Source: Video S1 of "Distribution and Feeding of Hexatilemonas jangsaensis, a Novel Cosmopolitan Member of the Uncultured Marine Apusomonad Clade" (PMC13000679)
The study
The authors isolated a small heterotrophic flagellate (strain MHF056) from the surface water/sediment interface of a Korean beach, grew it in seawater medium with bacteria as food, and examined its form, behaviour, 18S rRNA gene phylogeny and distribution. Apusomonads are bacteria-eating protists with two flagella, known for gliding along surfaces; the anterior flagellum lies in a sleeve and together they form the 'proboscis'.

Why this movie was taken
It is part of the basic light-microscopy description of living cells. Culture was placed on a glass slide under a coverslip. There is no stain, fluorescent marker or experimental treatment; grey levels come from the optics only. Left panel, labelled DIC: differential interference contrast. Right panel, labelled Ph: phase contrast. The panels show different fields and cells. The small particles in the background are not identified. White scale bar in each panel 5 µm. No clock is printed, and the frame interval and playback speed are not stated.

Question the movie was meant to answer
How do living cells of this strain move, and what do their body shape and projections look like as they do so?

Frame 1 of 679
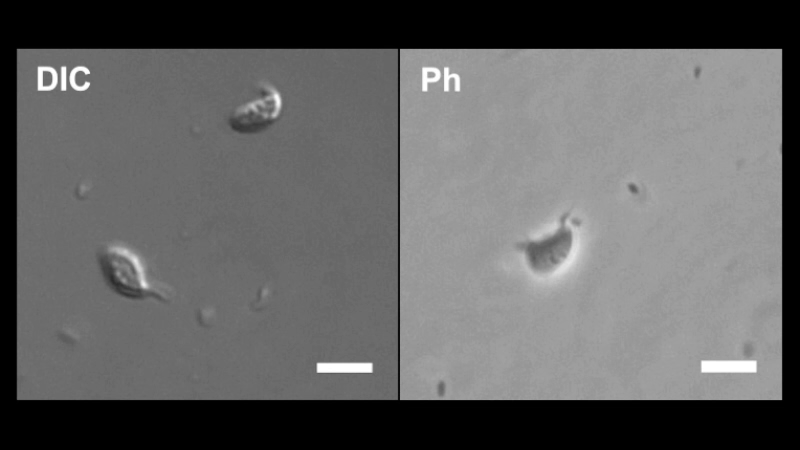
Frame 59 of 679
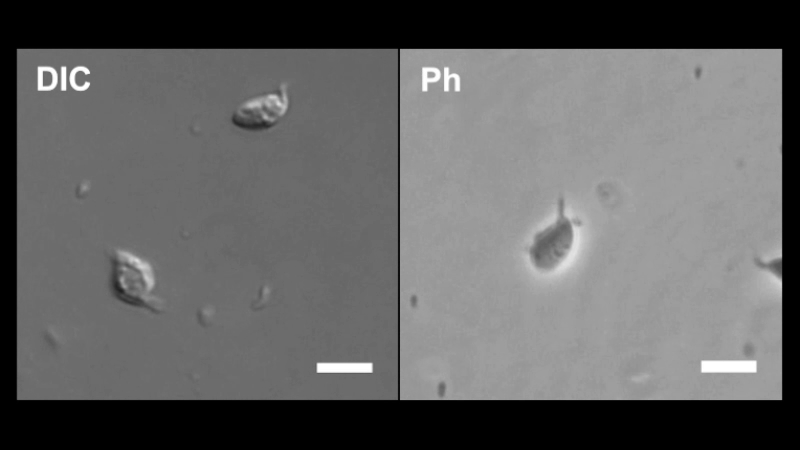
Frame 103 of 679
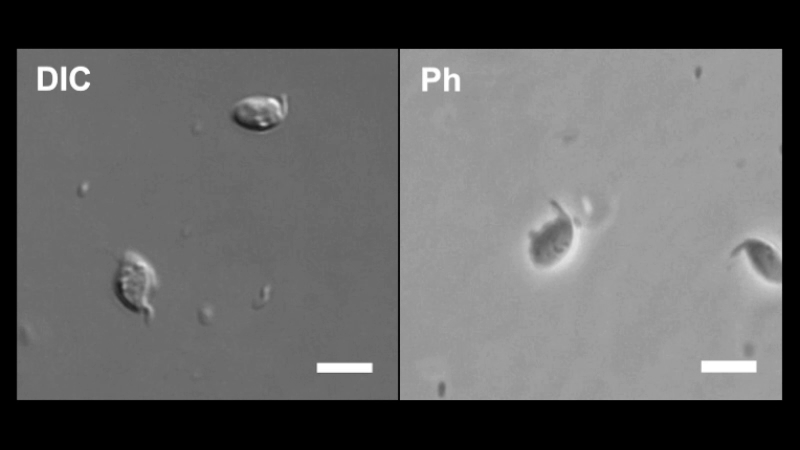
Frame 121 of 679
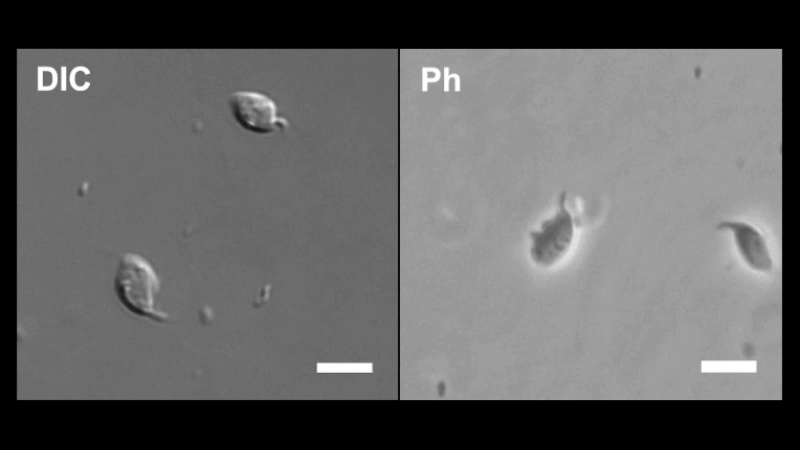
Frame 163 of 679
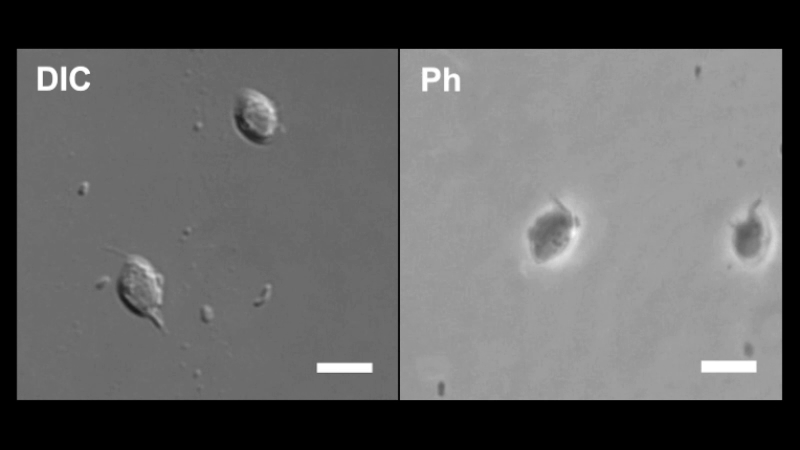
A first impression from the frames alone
A mostly one-sided proboscis sweep, opposite to the direction of turning, suggests the proboscis works as a single steering oar. Seen: looking from rear toward proboscis base, the folded proboscis usually lies to the cell's left as viewed. Examples are the central phase-contrast cell (39, 233, 465, 679), the phase-contrast glider (121, 175, 214), the upper DIC cell (195, 291, 349, 431) and the lower DIC cell (527). The large turns go the other way, clockwise: the central phase-contrast proboscis base passes from the top through the right to the lower right, the lower DIC one from lower right through down to upper left, the upper DIC one from right to down, and the glider's from upper left to right. Inference: a stroke pushing fluid back along one flank would rotate the cell away from that flank, as one oar turns a boat. Beating would then produce torque rather than forward thrust, which would explain why vigorous beating brings pivoting but little travel. The earlier notes guessed a flagellar asymmetry but did not link the stroke side to the turn side. Caveats: the proboscis sometimes points straight or to the other side (261, 427), only four cells are seen, and the contact sheets undersample the beat.

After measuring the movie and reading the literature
Left-beating snout does not predict turning
This tiny gliding cell beats its snout mostly to its left, as its describers already reported, and all four filmed cells turned overall to the right, but in the three that could be measured more left beating did not go with more right turning, so the 'single oar' idea is not supported, although a weak oar effect cannot be excluded.

The decisive tests of the oar idea cannot be run on this video: no cell has a still proboscis, and there are no flow tracers, no known frame rate and no free cell. The one test that can be run came out against it, in three cells.

The first reader proposed that the apusomonad's proboscis works as a single oar: it folds left, so the cell turns right. The description holds. Three cells traced against the body axis fold mostly left (medians +46°, +21°, +23°; left/right frames 220/4, 209/56, 190/74). Measured from the centroid-to-base line the bias stays strong in one cell, is weak in one and vanishes in one. The fourth folds left by eye. Net turning was clockwise in four of four cells (-110°, -162°, -182°; glider axis 132° to 37°).

The paper already reports the left beat, over more than 90°, and says cells bend or contract when changing direction. Its SEM shows the proboscis bent left in dorsal view.

An oar should turn the cell more when it strokes more to one side. Instead, left fold went with less clockwise turning: rank correlation with counterclockwise turn +0.45 (p 0.009), or a non-significant +0.28 with the base reference. The sign may reflect lag of the fitted axis, so I read it only as failure of the prediction. Sensitivity is limited: an injected oar effect of 14-17° per window moves the correlation only to about -0.3, so a weak oar is not excluded.

Individual stretches agree. The phase cell folded left almost always for 240 frames and barely changed direction. The upper DIC cell drifted counterclockwise by nearly 40° in its most left-biased period.

Turning by body reshaping is the best alternative, inferred rather than shown. Roundness rose in four of six turns. It did not rise in the lower DIC turn or the second upper DIC turn, though the latter is visibly reshaped, and it does not correlate with turn size over all windows. In that second turn the rear filament kept its direction within about 35° and showed no matching swing, but a filament stuck to the glass could do so even in rigid rotation.

The feeding cell in Video S2 folds right as viewed, toward its pseudopodia, perhaps because it is seen from the opposite face. It cannot test turning.

What is left is the common turn direction: four of four cells, p = 0.125, cause untested. It needs many more cells with known optical handedness.

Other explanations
Single steering oar, about 15%.
For: opposite signs of fold side and net turn in 4 of 4 cells.
Against: it predicts more clockwise turning in more left-biased windows. In 3 cells the within-cell rank correlation of left fold with counterclockwise turning is +0.45 (body-axis reference; circular-shift null -0.37 to 0.30; p 0.009), the wrong sign; with the base reference +0.28 (p 0.13). In 33 left-biased windows, 11 turned clockwise by >5°, 16 were still and 6 counterclockwise; in 17 others the counts were 11, 3 and 3.
Sensitivity: injecting an oar effect of 14-17° (SD) per window moves r only to -0.28 / -0.37, and 28-34° is needed for about -0.6. A weak oar would be missed, and attachment could absorb torque.

Proboscis points into the turn, about 15%.
For: the positive correlation.
Against: not significant with the base reference; lag of the fitted axis during bending gives the same sign.

Drag or traction by the trailing filament, posterior flagellum or pseudopods, about 10%.
For: filaments and pseudopods are attached at the rear in several turns.
Against: no force measure; untested.

Left bias as a reference-line artefact, about 5%.
For: the upper DIC median falls to +1°.
Against: the phase cell stays at +34°, and the paper independently states a left beat.

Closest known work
Nearest, PMC13000679 (source, opened). Same: left-directed beat, sweep over 90°, bending or contraction in turns. Left as new: only the direction of turning (4 of 4 clockwise) and the failed fold-turn test in 3 cells.
PMC5680276 (opened), tethered human sperm. Same: asymmetric beat gives torque about an attachment, with rotation tested against beat asymmetry. Differs: second-harmonic intensity predicts rotation (R = 0.91), average curvature only weakly (0.13 ± 0.65), so mean bend side is a poor torque proxy there too.
PMC12423646 (opened), review of flagella in free-living flagellates: the passages found do not treat apusomonads or gliding turns.
PMC11098555 (not opened, abstract only): Chlamydomonas modulates beat amplitudes of two flagella to steer.
Searches returned no other open apusomonad description; the classical taxonomic literature was not checked.

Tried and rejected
First masks failed because hole-filling swallowed the panels; one script returned nothing. The first proboscis tracer missed most phase frames and clipped DIC proboscides; it was replaced. The beat spectrum gave no dominant peak (shares 0.03-0.07), so no beat rate is claimed. Video S2 axis fits were too disturbed to measure turning. Roundness did not correlate with turn size and did not rise in 2 of 6 turns. The glider's proboscis was judged by eye only.

